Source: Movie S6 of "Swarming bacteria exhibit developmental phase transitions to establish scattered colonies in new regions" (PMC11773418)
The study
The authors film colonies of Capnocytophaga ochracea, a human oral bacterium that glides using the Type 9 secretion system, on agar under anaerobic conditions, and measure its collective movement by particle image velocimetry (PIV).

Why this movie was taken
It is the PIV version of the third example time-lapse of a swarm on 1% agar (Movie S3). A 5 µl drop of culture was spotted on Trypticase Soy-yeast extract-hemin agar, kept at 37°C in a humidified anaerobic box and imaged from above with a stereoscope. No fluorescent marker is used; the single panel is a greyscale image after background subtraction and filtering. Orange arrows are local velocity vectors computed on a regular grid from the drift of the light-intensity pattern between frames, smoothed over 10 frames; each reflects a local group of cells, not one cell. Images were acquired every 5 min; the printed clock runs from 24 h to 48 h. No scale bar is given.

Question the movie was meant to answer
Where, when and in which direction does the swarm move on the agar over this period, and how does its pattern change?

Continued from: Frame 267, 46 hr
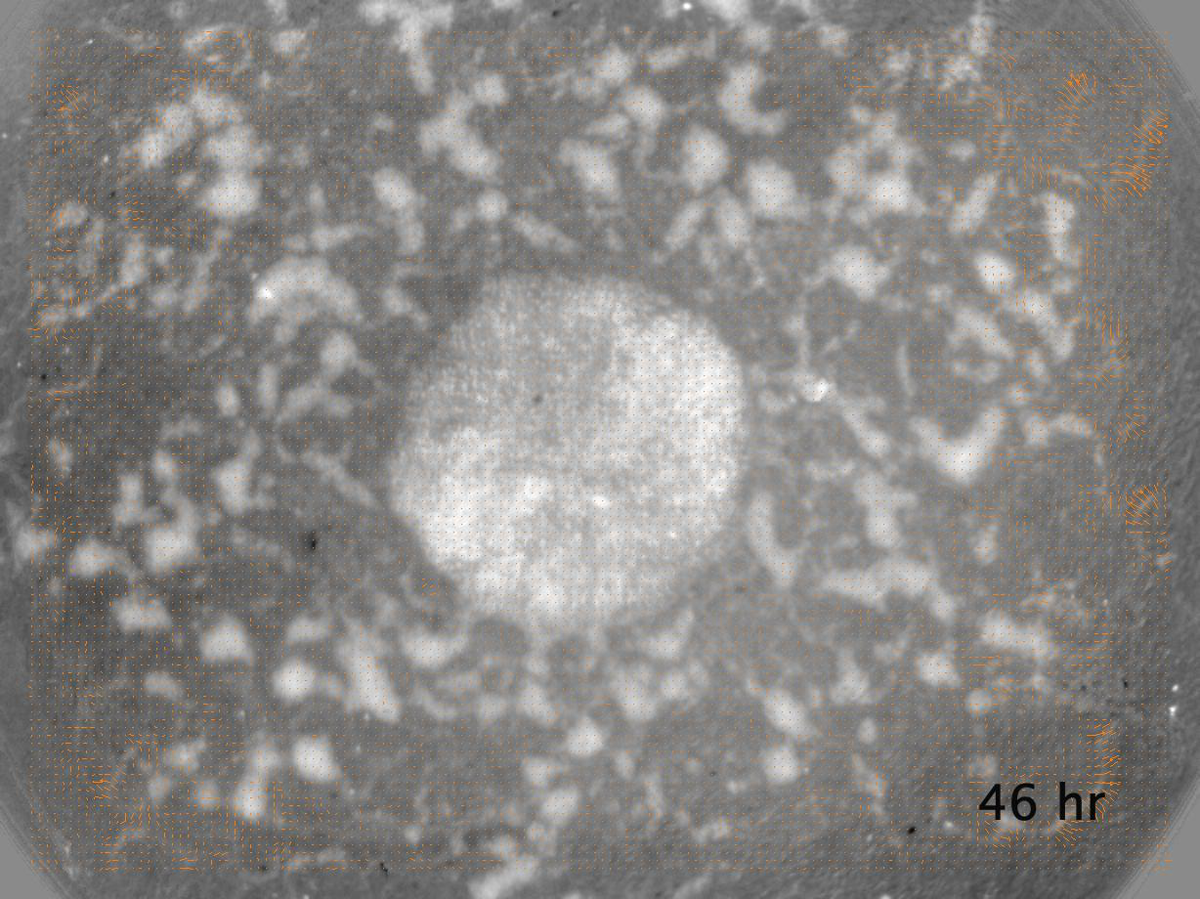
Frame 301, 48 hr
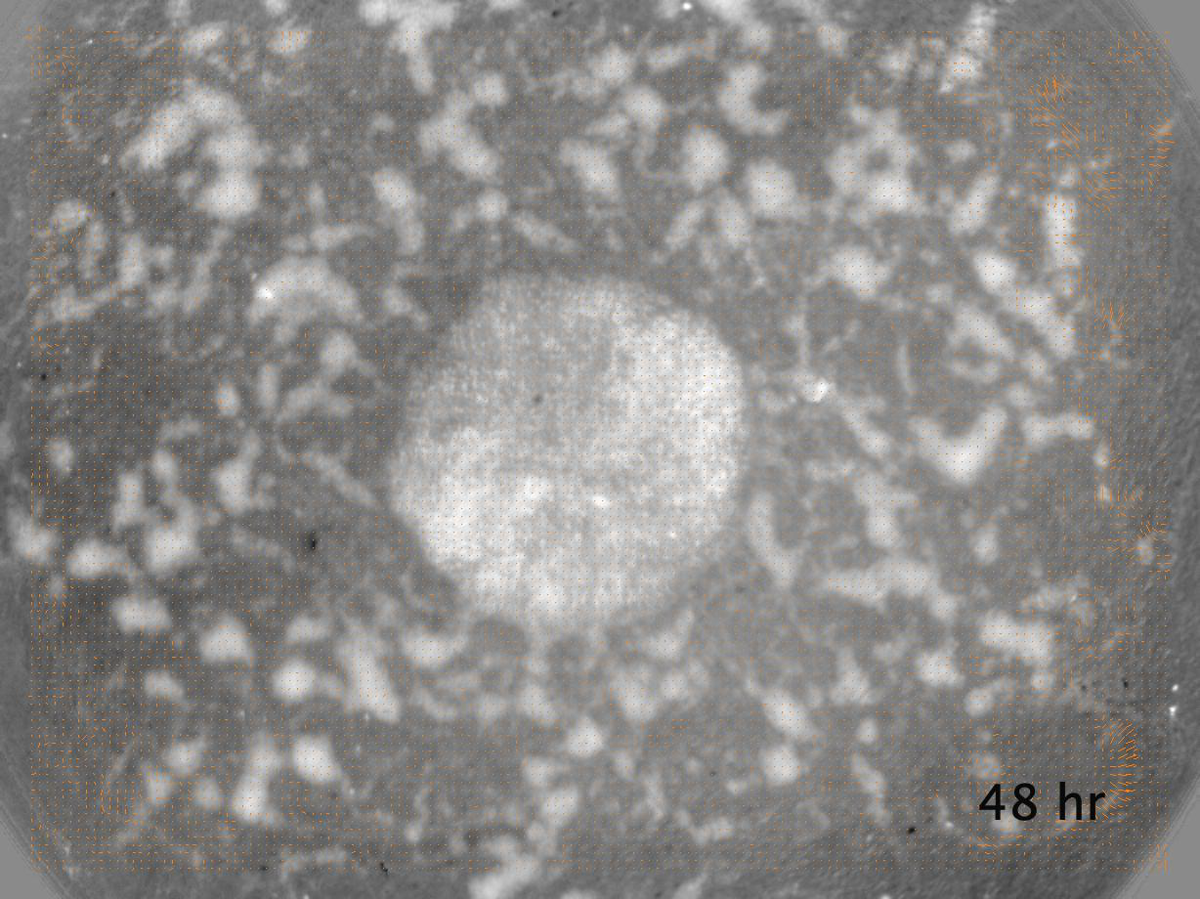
The swarm ends as a largely stationary field of clumps, with the last coordinated gliding confined to its outer limit. On the most active flank, only the short lower front still moves clearly outward, by less than 0.1 colony widths. The outermost upper group weakens, while its neighbour shifts slightly back toward the colony without a clear advance. Midway, the group that kept long vectors settles into a small ring and its motion fades, which supports local gathering or turning.

Behind this limit, the front-parallel strand thickens and lengthens, while the bent strand's thin tail breaks into beads, probably as jammed cells pack together and divide. On the opposite flank's upper side, neighbouring clumps join into an arch as motion nearly disappears. The open ring persists and the colony's outline is unchanged.

Across the day, outward streaming has given way to local gathering and growth. The movie cannot separate crowding from drying or nutrient loss as the cause.

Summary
*Capnocytophaga ochracea* spreads by sending gliding groups out from a dense colony that itself stays largely in place. The Type 9 system probably powers this by exporting adhesins that a cell-surface motor moves against the agar, though a fluid film could help; in the relative *C. gingivalis*, swarm fluid moves with the swarm (PMC10434198). At 24 h faint strands already lay outside the colony, and the colony's own rim was creeping outward. By 27 h the strands had lengthened and branched, and by 30–33 h they formed a broken, advancing ring. Cells behind the ring gathered into clumps that mostly stayed put and thickened, probably through crowding, stacking, growth and capture of arriving cells. The best-tracked flank slowed step by step, from about 0.16 colony widths per 3 h at 27–30 h to about 0.1 by 33–36 h and less later, while streams folded into loops, V shapes and rings. By 48 h the visible territory was mostly stationary clumps, with limited motion near the rim. The colony widened by roughly 10–15%, nearly all before 33 h, so most later change came from cells already outside it. Crowding, drying and nutrient loss remain possible causes of slowing.

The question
The movie answers this partly. The active rim advances outward on every side where it can be followed. Individual groups move outward and sideways in similar measure, with little inward flow, and the sideways part is more often clockwise. After the first hours the dense colony hardly moves. Movement is strongest at about 27–36 h, and the 30 h frame shows the ring best. The 36 h frame shows mixed motion and clumping; the 42 h and 48 h frames show condensation into clumps, with the last vectors near the rim. Spreading began before the movie starts, so its onset is not captured; some far-out vectors at 24 h are probably noise. Later motion is underestimated where the front reaches the tracking limit, from about 30 h on the upper side and 33 h on the flank opposite the most active one. PIV misses flow along uniform strands, and without a scale bar speeds are only relative.

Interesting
1. Cells may form a nearly invisible sheet around the strands. The agar's fine texture weakens slightly after the rim passes compared with agar beyond it, and faint strands later appear in apparently bare gaps. A smoother zone already surrounded the colony at 24 h, so confidence is low to moderate. Phase-contrast or fluorescent imaging at high magnification would test this, and a dye would separate cells from fluid.

2. Clumps formed by about 36 h mostly keep their positions to 48 h while thickening, suggesting that jamming fixes sites for growth. New cover slows toward the end, rising only from 26% to 28% of the zone around the colony after 42 h. The cause is uncertain. Mixing labelled and unlabelled cells would separate capture from division, and transplanting clump cells to fresh agar would show whether they can still glide. Varying moisture and nutrients separately would test other limits.

3. Groups drift clockwise more often than anticlockwise from 24 to 39 h (about 70% of moving patches), and streams curve into loops. A turning bias during aligned gliding could produce both. The first of the paper's other two examples shows the same bias, but the second does not, and *C. gingivalis* swarms and *F. johnsoniae* vortices are reported as counterclockwise (PMC9127263), so confidence is low. Single-cell tracking, with the image orientation checked, and comparing loop frequency in gliding mutants with partial motility would test it.

